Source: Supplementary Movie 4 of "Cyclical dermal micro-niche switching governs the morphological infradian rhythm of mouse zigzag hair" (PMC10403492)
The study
Zigzag hairs in the mouse coat have three bends. The authors pluck back hair to start synchronous regrowth, then follow cells in the hair bulb (the base of the follicle, containing hair matrix and dermal papilla cells) to learn how bends are made.

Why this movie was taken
It is part of the description of cell behaviour in the bulb around the second bend. The follicle is imaged by confocal microscopy in an anaesthetised H2B-EGFP/Fucci596 reporter mouse, through cut skin. Green is H2B-EGFP, which labels all nuclei; the mouse also carries mKO2, a G0/G1 marker, but no separate mKO2 colour is evident in the two frames seen. Single panel, no treatment beyond hair removal. The stage is 13.0 days after depilation in the file list, but 12.5 days in the figure legend. The printed clock runs from 0:00:00 to 10:00:00, apparently hours, whereas the Methods state 30-min intervals for 4 or 6 h. Scale bar 20 µm.

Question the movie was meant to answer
Do the shape of the follicle and the arrangement of its cells change over these hours, and if so, where?

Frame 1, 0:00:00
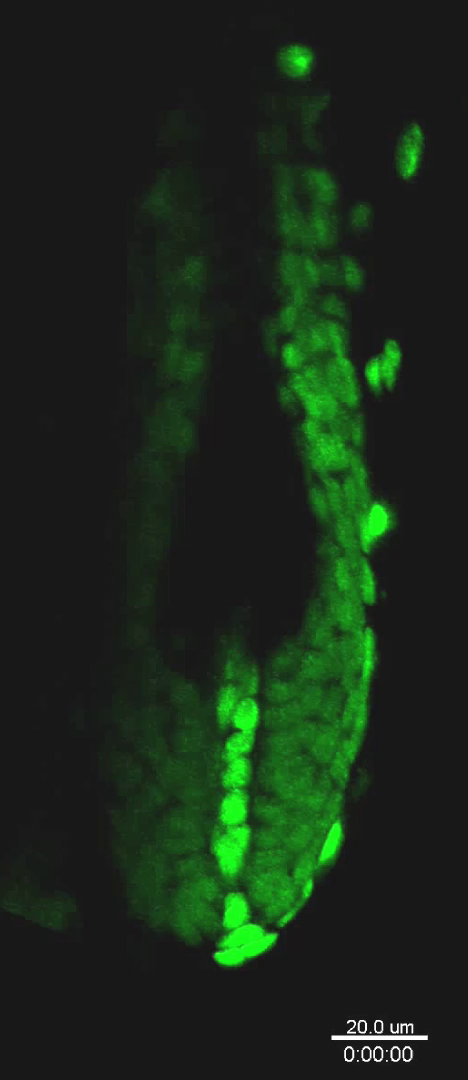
This is the bulb of a growing mouse hair follicle, the factory that builds the hair from its base. The dermal papilla, a slender core of mesenchymal cells, signals to the surrounding epithelial matrix. In growing follicles generally, matrix cells divide low in the bulb, then move upward and differentiate into the hair shaft and inner root sheath, while the outer root sheath and dermal sheath wrap the outside. A bend requires this output to become uneven in time or between sides, so the experiment asks whether bulb shape and cell arrangement shift around the second bend.

At the start, the papilla stands nearly single file on the bulb's midline, its bright nuclei joining a flattened cluster at the base. Matrix nuclei pack both flanks and are dimmer, perhaps because repeated division dilutes H2B-EGFP, though promoter activity could also differ. Elongated nuclei along one edge probably belong to the sheaths. The dark zone above the papilla is where the precortex and young shaft should lie, with melanin probably hiding their nuclei. One wall looks fainter, but uneven light penetration could explain that, so it is not evidence of fewer cells. The follicle is fairly straight, with no obvious bend yet; a single frame cannot show movement.

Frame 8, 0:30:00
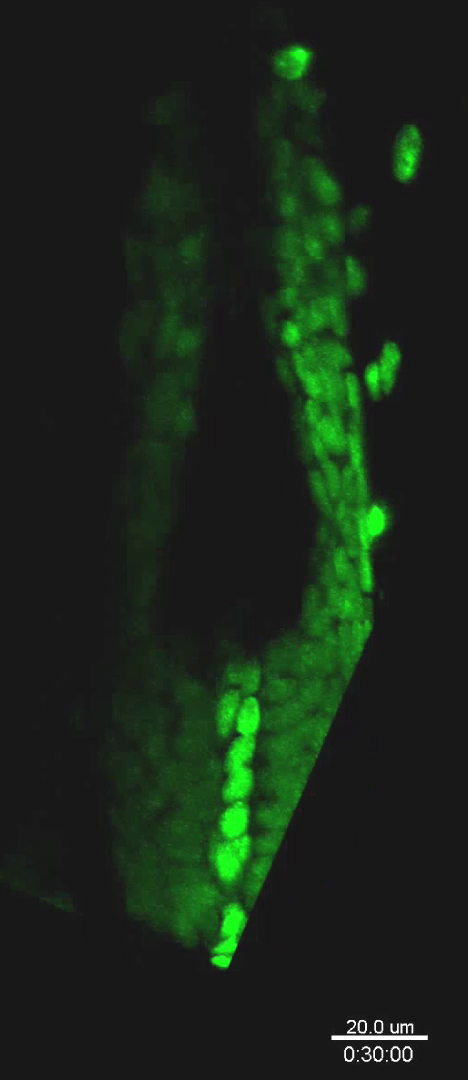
The follicle's inner wall moves upward while its base and outer coat stay put. On both flanks beside and above the dark pre-shaft zone, inner nuclei rise about 4–5 µm in this half hour, less (about 3 µm) toward the bulb. Matrix beside the papilla hardly moves, nor do the outer sheath nuclei higher up or the dermal cells, so the whole field is not drifting. This fits inner root sheath, and perhaps outer shaft cells, sliding up along the outer root sheath as hair is produced, at roughly 9 µm per hour.

The papilla does the opposite: its lower nuclei sit roughly 2 µm closer to the base and its uppermost about 1 µm. Its nuclei keep their order and can be matched one to one, so no papilla cell visibly divides, leaves or swaps places, as expected of a signalling core that in growing follicles generally divides rarely. A small tilt could add to its shift.

The matrix and sheath missing from one lower flank have not been lost: the straight cut marks the edge of the imaged volume. No division or bend appears.

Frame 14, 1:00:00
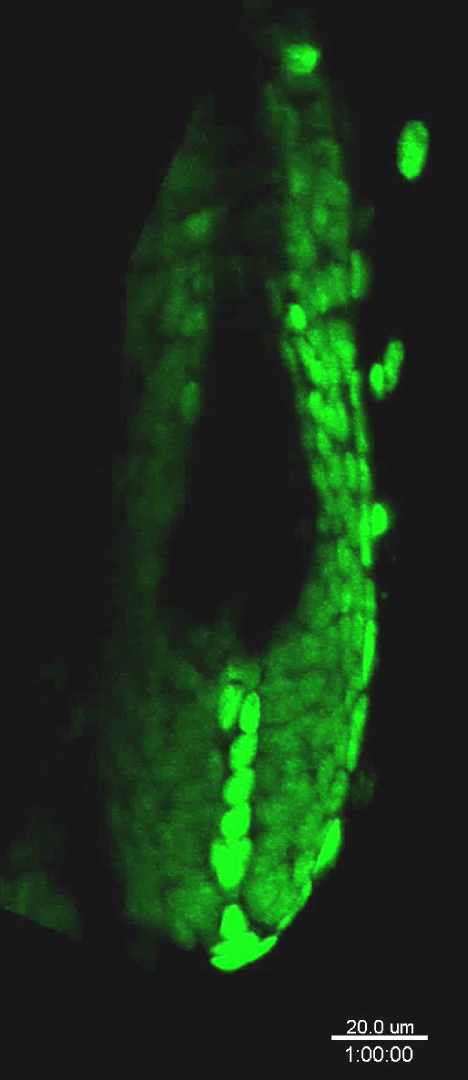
The inner wall keeps climbing at about the same speed. On both flanks the nuclei beside the upper pre-shaft zone rise another 4–5 µm, those beside its middle about 3–4 µm and those near the bulb under 2 µm, while dermal cells stay within about 1 µm. One compact bright nucleus in the inner wall can be followed and rises about 3 µm. Faster movement higher up means the wall stretches along its length, as sheath cells elongating while they rise would do. All nuclei also brighten by about a third, so the optical conditions changed too, but that alone would not move inner cells past still neighbours.

The restored lower flank shows how two tissues fit together at the base. Matrix cells fill the space beside the papilla and curve in beneath it, pinching it to a narrow neck above the flattened basal cluster. Thin nuclei run along the outer edge toward that cluster, probably dermal sheath cells meeting the papilla's stalk. The papilla nuclei keep their order, mostly within about 1 µm of their previous positions. No division or bend is evident.

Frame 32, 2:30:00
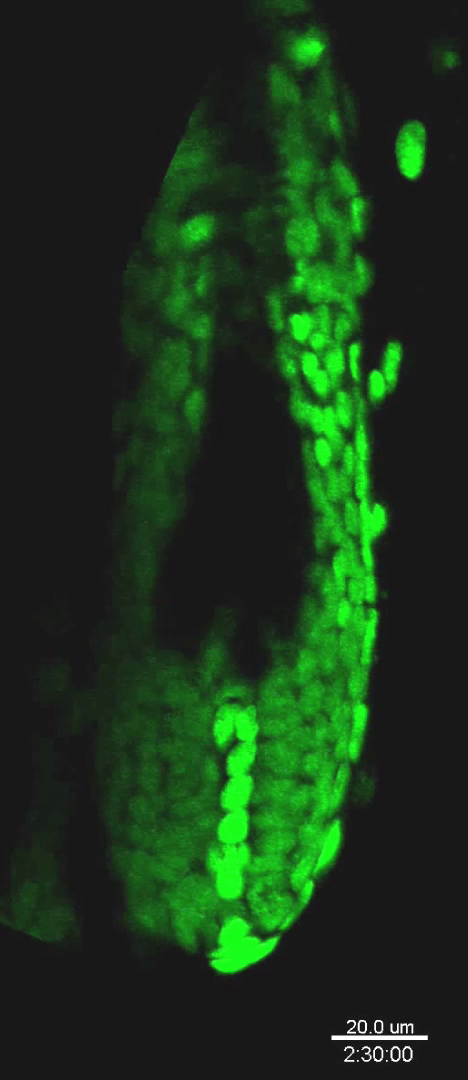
The upward slide of the inner wall stops, and the tissue around the papilla begins to sink. Inner nuclei that had risen about 9 µm in the first hour now stay within about 1 µm on the fainter flank. On the brighter flank they hold beside the upper pre-shaft zone but end about 2–3 µm lower along its sides; only the highest wall still seems to creep up. The halt suggests that transport stalled soon after imaging began, perhaps from anaesthesia or the cut skin, though this movie cannot say why.

The papilla seems to shorten slightly while its foot stays anchored. Its upper nuclei end about 2–4 µm nearer the base, those below about 1–2 µm, while the basal cluster and dermal cells barely move. Matrix on the flanks sinks about 1 µm too, so the lower bulb may be settling as a whole; a small tilt would foreshorten it similarly. All papilla cells keep their order.

Beside the papilla's neck, one matrix nucleus looks large, round and mottled; it could be preparing to divide, but no division is seen. The outline holds, without a bend.

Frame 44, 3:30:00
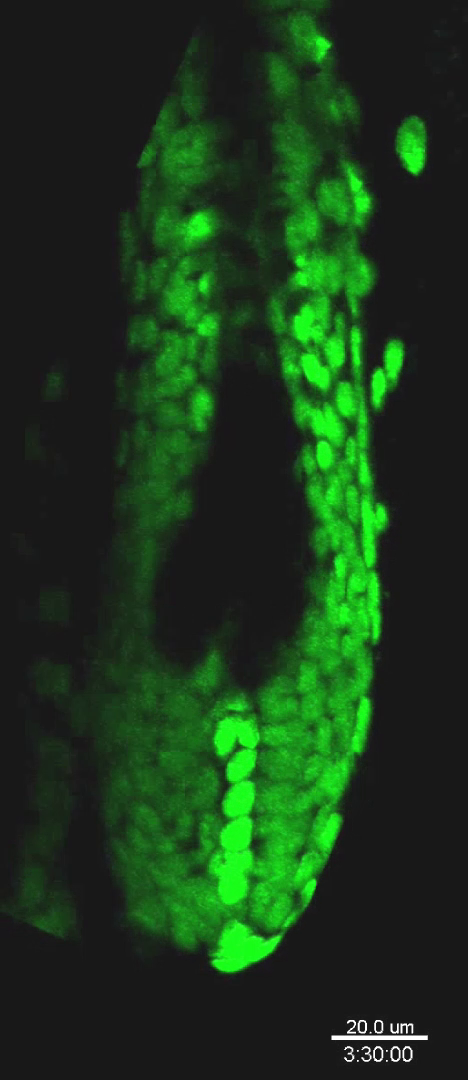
The papilla keeps shortening against an anchored foot. Its tip nuclei end about 2 µm nearer the base and the column below about 1 µm, while the basal cluster and the cells outside hardly move. Now the lower border of the dark pre-shaft zone also descends, by roughly 3 µm, so the papilla tip and the matrix capping it seem to travel together. The upper bulb may therefore be compacting as a unit, although gradual tilting remains possible. The papilla nuclei keep their order, so this is a change of spacing rather than cell exchange.

The follicle wall higher up shows no matching descent: its bright inner nuclei stay within about 1–2 µm. Nuclei in the fainter wall emerge individually and thin outer nuclei line up along the opposite edge, probably because the optical plane shifted, which also weakens any idea that the faint wall lacked cells.

The mottled matrix nucleus is no longer distinct; it may have left the plane or divided unseen. No bend is evident.

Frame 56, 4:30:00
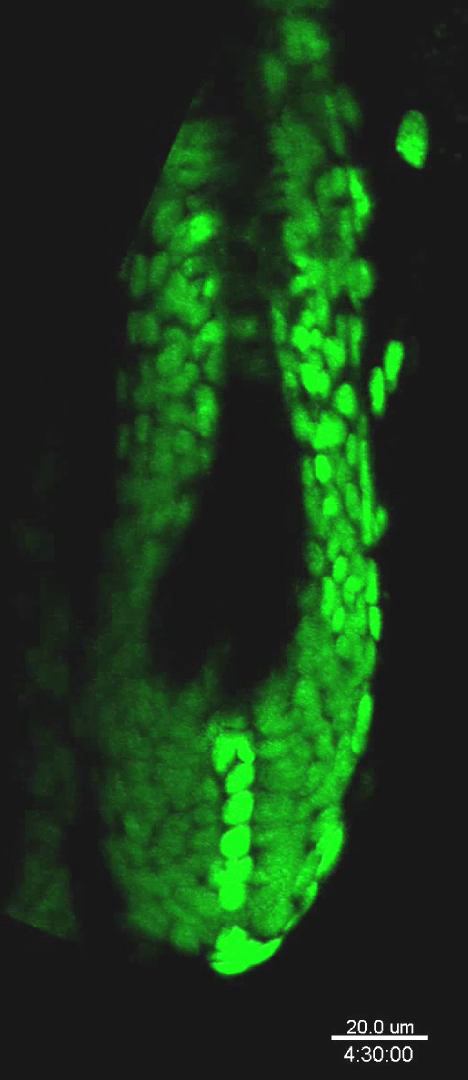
The lower bulb keeps compacting toward its anchored foot. The papilla's tip nuclei end about 3 µm nearer the base, the nuclei below about 2 µm, and the lowest about 1.5 µm, while the basal cluster moves well under 1 µm. Descent is steady across both half-hours, and the cells keep their order with less space between them. Matrix on both flanks sinks about 1.5 µm with the column, so papilla and matrix seem to settle together, the papilla tip most, rather than the papilla losing cells or being squeezed alone.

The floor of the dark pre-shaft zone descends with the tip, and its small peak of matrix beside the tip flattens or leaves the plane. Inner nuclei in the brighter wall beside this zone also sit about 2 µm lower, whereas the fainter wall holds. The follicle's outer edge and neighbouring dermal cells hold, which argues against simple drift, though tilt remains possible.

Dim nuclei bridging the follicle above the dark zone, probably young shaft cells, become clearer. No division or bend is evident.

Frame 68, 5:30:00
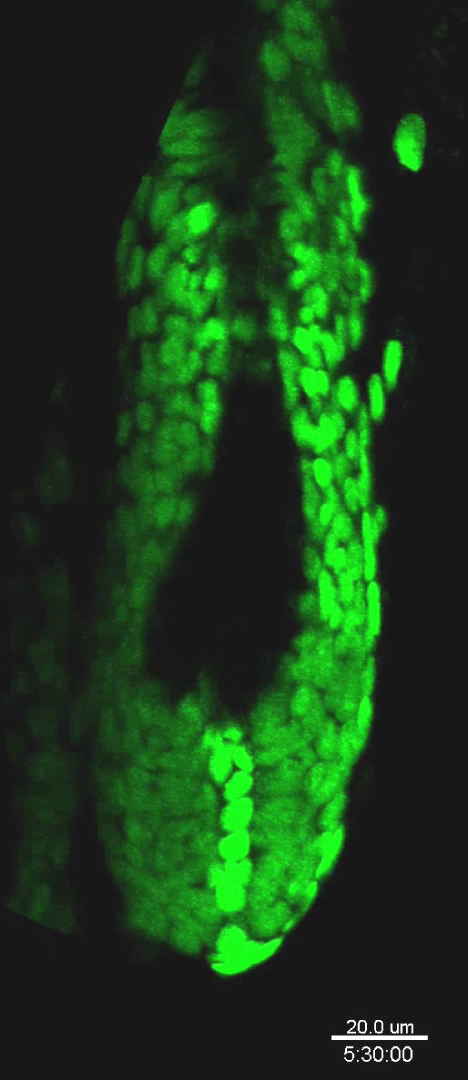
The upper wall starts to rise again while the papilla's shortening tails off. Beside the shaft, inner nuclei on both flanks end about 1.5–2 µm higher, and on the fainter flank this continues down beside the dark pre-shaft zone. Inner nuclei of the brighter wall beside that zone do not join in, staying within about 1 µm, and dermal cells hold. After about three and a half hours with little upward movement, transport of inner root sheath or shaft cells therefore seems to be restarting, at about 2 µm per hour against roughly 9 in the first hour. Early slowing under anaesthesia or after skin cutting remains a guess.

The papilla's upper nuclei end about 1–2 µm nearer the base, while the lower ones and the basal cluster scarcely move. The column may be approaching its tightest packing, or the tilt may be easing. Small bright nuclei now sit around the tip, but they could simply have entered the plane, so they do not show division. A small matrix peak also stands beside the tip.

Elongated, probably outer sheath nuclei appear along the fainter flank as more of it is imaged. No bend is evident.

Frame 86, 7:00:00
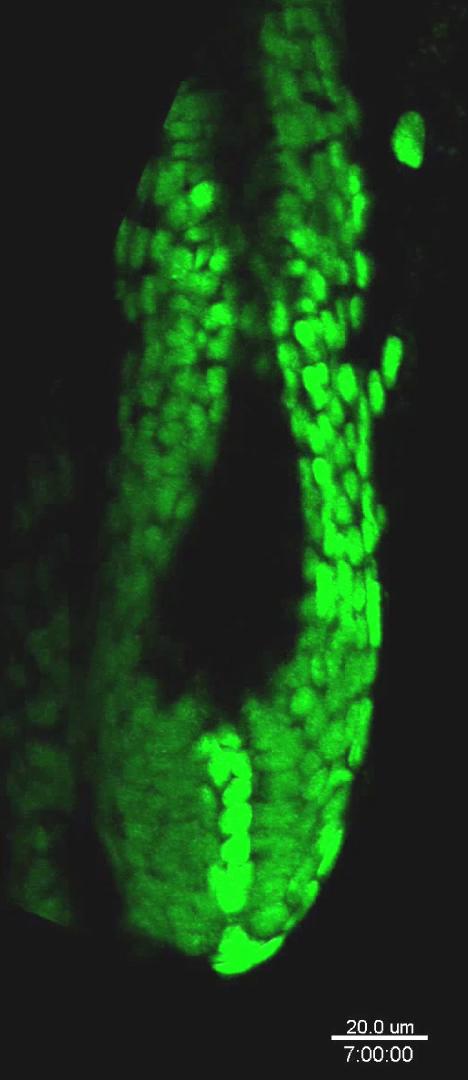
The follicle's upper wall rises faster while the papilla still settles toward its base. On the fainter side, the bright inner nucleus rises about 4–5 µm, gradually across the interval, and most nuclei beside the dark pre-shaft zone rise about 3–4 µm. On the opposite side, nuclei beside the shaft rise about 3 µm, and outer-lying nuclei beside the dark zone about 2–3 µm, but the inner nuclei facing that zone only about 1 µm. Neighbouring dermal cells hold within about 1 µm, so the whole tissue is not simply drifting. This fits upward transport of differentiating cells, probably inner root sheath, at roughly 3 µm per hour, still far slower than in the first hour. The flanks thus differ little beside the shaft and most beside the dark zone.

The papilla's upper nuclei descend about 1–2 µm while its lowest hardly move, so shortening has slowed without stopping. The wall and papilla moving apart argues against overall shrinkage; local tilting remains possible. The uneven rise of the two sides could matter for bending, but no bend is visible.

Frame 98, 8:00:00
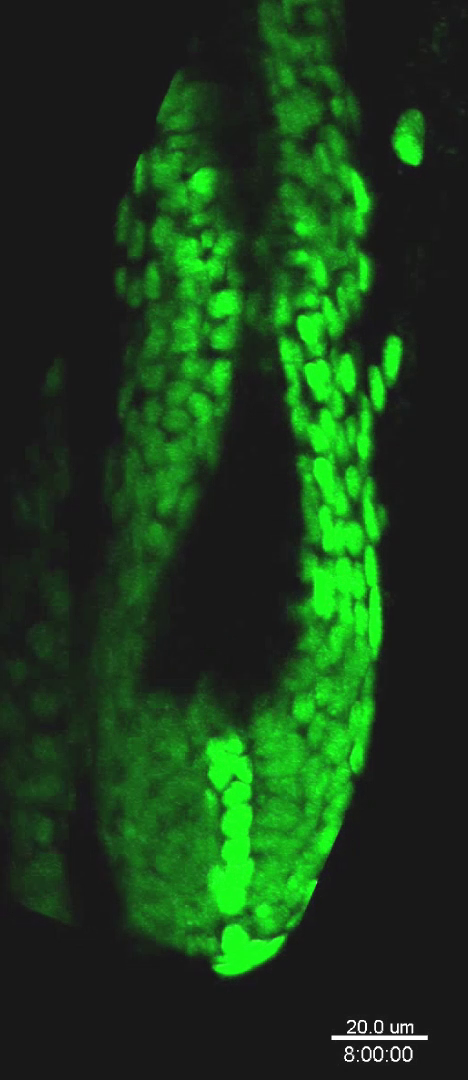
The upper wall keeps rising on both sides, and the flanks differ mainly beside the dark pre-shaft zone. On the fainter side, inner nuclei rise about 3 µm beside the upper shaft and 2–2.5 µm lower down, over both half-hours. On the opposite side, nuclei beside the shaft rise about 2–2.5 µm and outer-lying ones lower down about 1.5 µm, but the inner nuclei facing the dark zone rise less than 1 µm. Stronger upward transport along one side of the young shaft could help load a bend, but a slight rotation or change of plane could produce a similar imbalance while nearby dermal cells hold.

Below, the papilla tip settles only about 1 µm more above an almost fixed foot. The dark zone broadens by about 3 µm toward the fainter flank and its floor flattens, perhaps because pigmented precortex or its shadow hides more matrix nuclei there; cell loss is not shown. Beside the papilla's neck, one small, compact, unusually bright nucleus appears at 8:00. It could hold condensed chromatin in a dividing or dying cell, or have entered the plane; no daughters are seen. No bend is evident.

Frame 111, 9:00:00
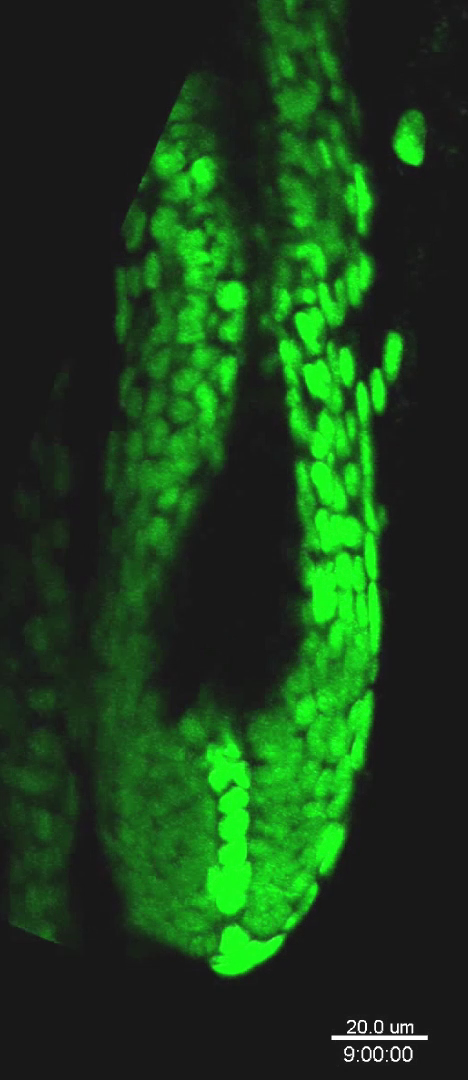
Both sides of the upper wall keep rising, but more slowly. On the fainter flank inner nuclei climb about 2 µm over the hour and shift about 0.5–1 µm toward the midline. Opposite, nuclei beside the shaft climb about 1.5 µm, whereas inner nuclei facing the dark pre-shaft zone stay within about 0.5 µm. The imbalance therefore persists beside that zone, as unequal transport of inner root sheath or shaft cells might produce. However, the edges of the imaged volume have also turned slightly, so residual rotation could contribute.

The papilla tip settles about 1 µm more above its fixed foot. On the fainter side, the floor of the dark zone drops roughly 4–5 µm at its edge, more than the tip, and the adjoining wall encroaches 3–4 µm, undoing the broadening noted last time. That broadening was probably a shifting pigment shadow or optical plane, not steady precortex expansion.

The compact bright nucleus beside the papilla's neck is gone, without recognisable daughters. Thin sheath nuclei wrap the lower flank again as the imaged volume includes it. No division or clear bend is evident.

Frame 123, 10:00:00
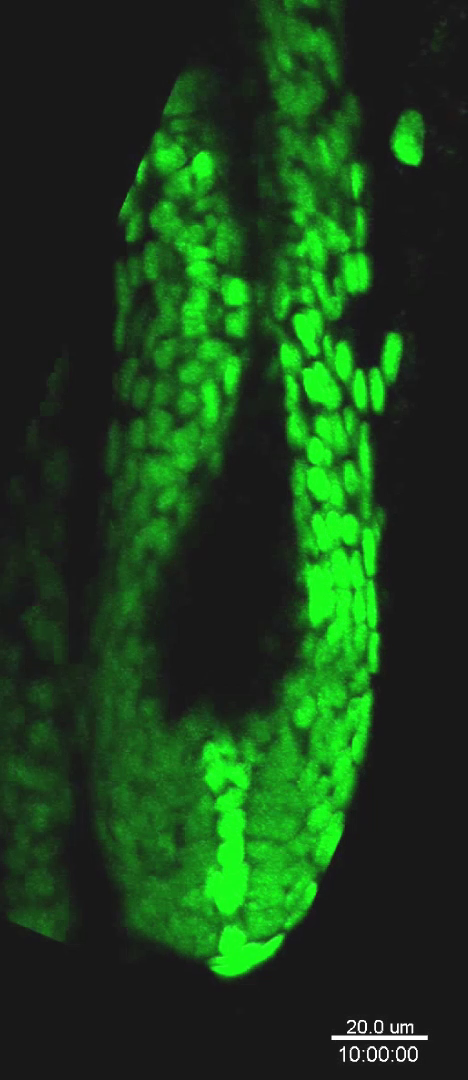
The follicle is close to rest, with its upward transport and papilla shortening both fading. On the fainter flank, inner nuclei rise only about 1 µm over the hour, evenly through both halves. Opposite, nuclei beside the shaft rise slightly less, and those facing the dark pre-shaft zone stay put or end about 1 µm lower, so the two sides remain slightly unequal. The papilla's foot holds and its tip no longer settles, but in the last half-hour its tip nuclei end about 1.5 µm nearer the fainter flank, the column below about 0.5–1 µm. Dermal cells shift about 0.4 µm the same way, so the real lean is about 1 µm at most. Uneven matrix pressure could cause it, but a small change of plane is as likely, since papilla nuclei look less distinct and other thin outer nuclei appear along the far edge.

Over ten hours, then, arrangement changed more than outline: the inner walls slid up in the first hour, paused, then rose again slowly and unequally, while papilla and matrix sank toward an anchored foot. This might precede bending, but no bend formed.

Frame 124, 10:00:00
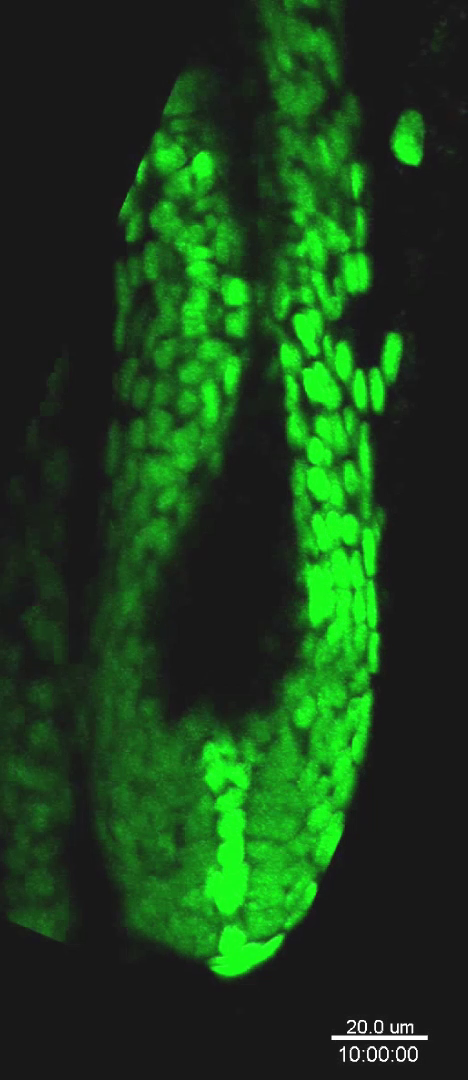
The follicle shows no new behaviour here, because the clock still reads 10:00:00 and every papilla, matrix and wall nucleus matches the previous frame. This is the same time point held at the movie's end, so the stillness is not evidence that the tissue has come to rest.

It also leaves the last half-hour's sideways shift of the upper papilla nuclei untested. Without a later time point, a real lean of the column under uneven matrix pressure cannot be told from a small change of plane. My description of the follicle as "close to rest" therefore depends only on the slowing seen up to ten hours, and transport could still have resumed afterward.

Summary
The hair bulb builds hair by coupling a signalling core, the dermal papilla, to surrounding epithelial matrix. In growing follicles generally, matrix cells divide, move up and become shaft and inner root sheath. Here the inner wall moved up in two phases. In the first hour inner nuclei on both flanks rose about 9 µm beside the upper dark zone, while dermal cells, outer sheath nuclei (at first) and matrix beside the papilla stayed put. From 1:00 to about 4:30 the rise nearly stopped; it then resumed at about 2–3 µm per hour and faded toward 10:00.

The lower bulb did the opposite. Between 0:00 and 10:00 the papilla's upper nuclei sank about 12 µm, three-quarters of it by 5:30, in largely preserved order; its lower nuclei sank about 7 µm, closing the neck above a basal cluster that moved only about 2 µm. Matrix on both flanks sank about 5 µm, and the floor of the dark zone, probably pigmented precortex, sank with the tip. No division was resolved. Transport was slow after the first hour, perhaps because of anaesthesia or skin cutting.

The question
The movie answers it partly. Cell arrangement changes in two places: the papilla and adjoining matrix, which settle toward the base (0:00, 2:30, 5:30), and the wall above, which slides up (0:00 to 1:00, then 4:30 to 10:00). Shape changes mainly inside: the dark pre-shaft zone sinks at its floor, narrows above and becomes asymmetric (1:00 against 10:00). The visible outer contour of the lower bulb and its base hardly change, and no sharp outward bend forms. Nearby dermal cells move little, which argues against whole-field drift. However, different nuclei enter the plane as time passes, so tilt or rotation could explain some changes, and one follicle without a non-bending comparison cannot link them to bending.

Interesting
1. Inner wall cells slide past a still outer sheath at about 9 µm per hour, then stop at 1:00 and restart at a third of that speed. I am fairly sure of the movement, because neighbouring layers differ, but not of why it stopped. Repeating the imaging while varying anaesthesia, temperature and light dose would show whether imaging slowed the follicle.

2. After 5:30 the flanks differ, mostly beside the dark zone. Nuclei on the fainter flank rise about 10–11 µm by 10:00. Opposite, they rise about 7 µm beside the shaft, but inner nuclei facing the dark zone rise 2 µm or less. Unequal supply of inner sheath or shaft could load a bend. I am fairly sure of the difference in this view, but not of its cause. Tracking both flanks in three dimensions, at bend and non-bend stages, would show whether the faster side predicts bend direction.

3. The fainter wall moves inward. Its inner nuclei shift 5–9 µm toward the midline between 1:00 and 10:00, some 4 µm of it before they rise again, and the upper dark zone narrows by about a third. Because nuclei themselves move, a pigment shadow alone is unlikely, but rotation is possible. The inner sheath may be reshaping the young shaft; membrane-labelled albino follicles would test this.

4. The papilla column itself shortens by only about a sixth without obvious cell loss; the rest of its descent is sinking, shared with the matrix. Settling of the whole lower bulb, or contraction of papilla cells, could explain this, and tilt foreshortens too. Measuring three-dimensional length and cell number, then inhibiting actomyosin, would test it.

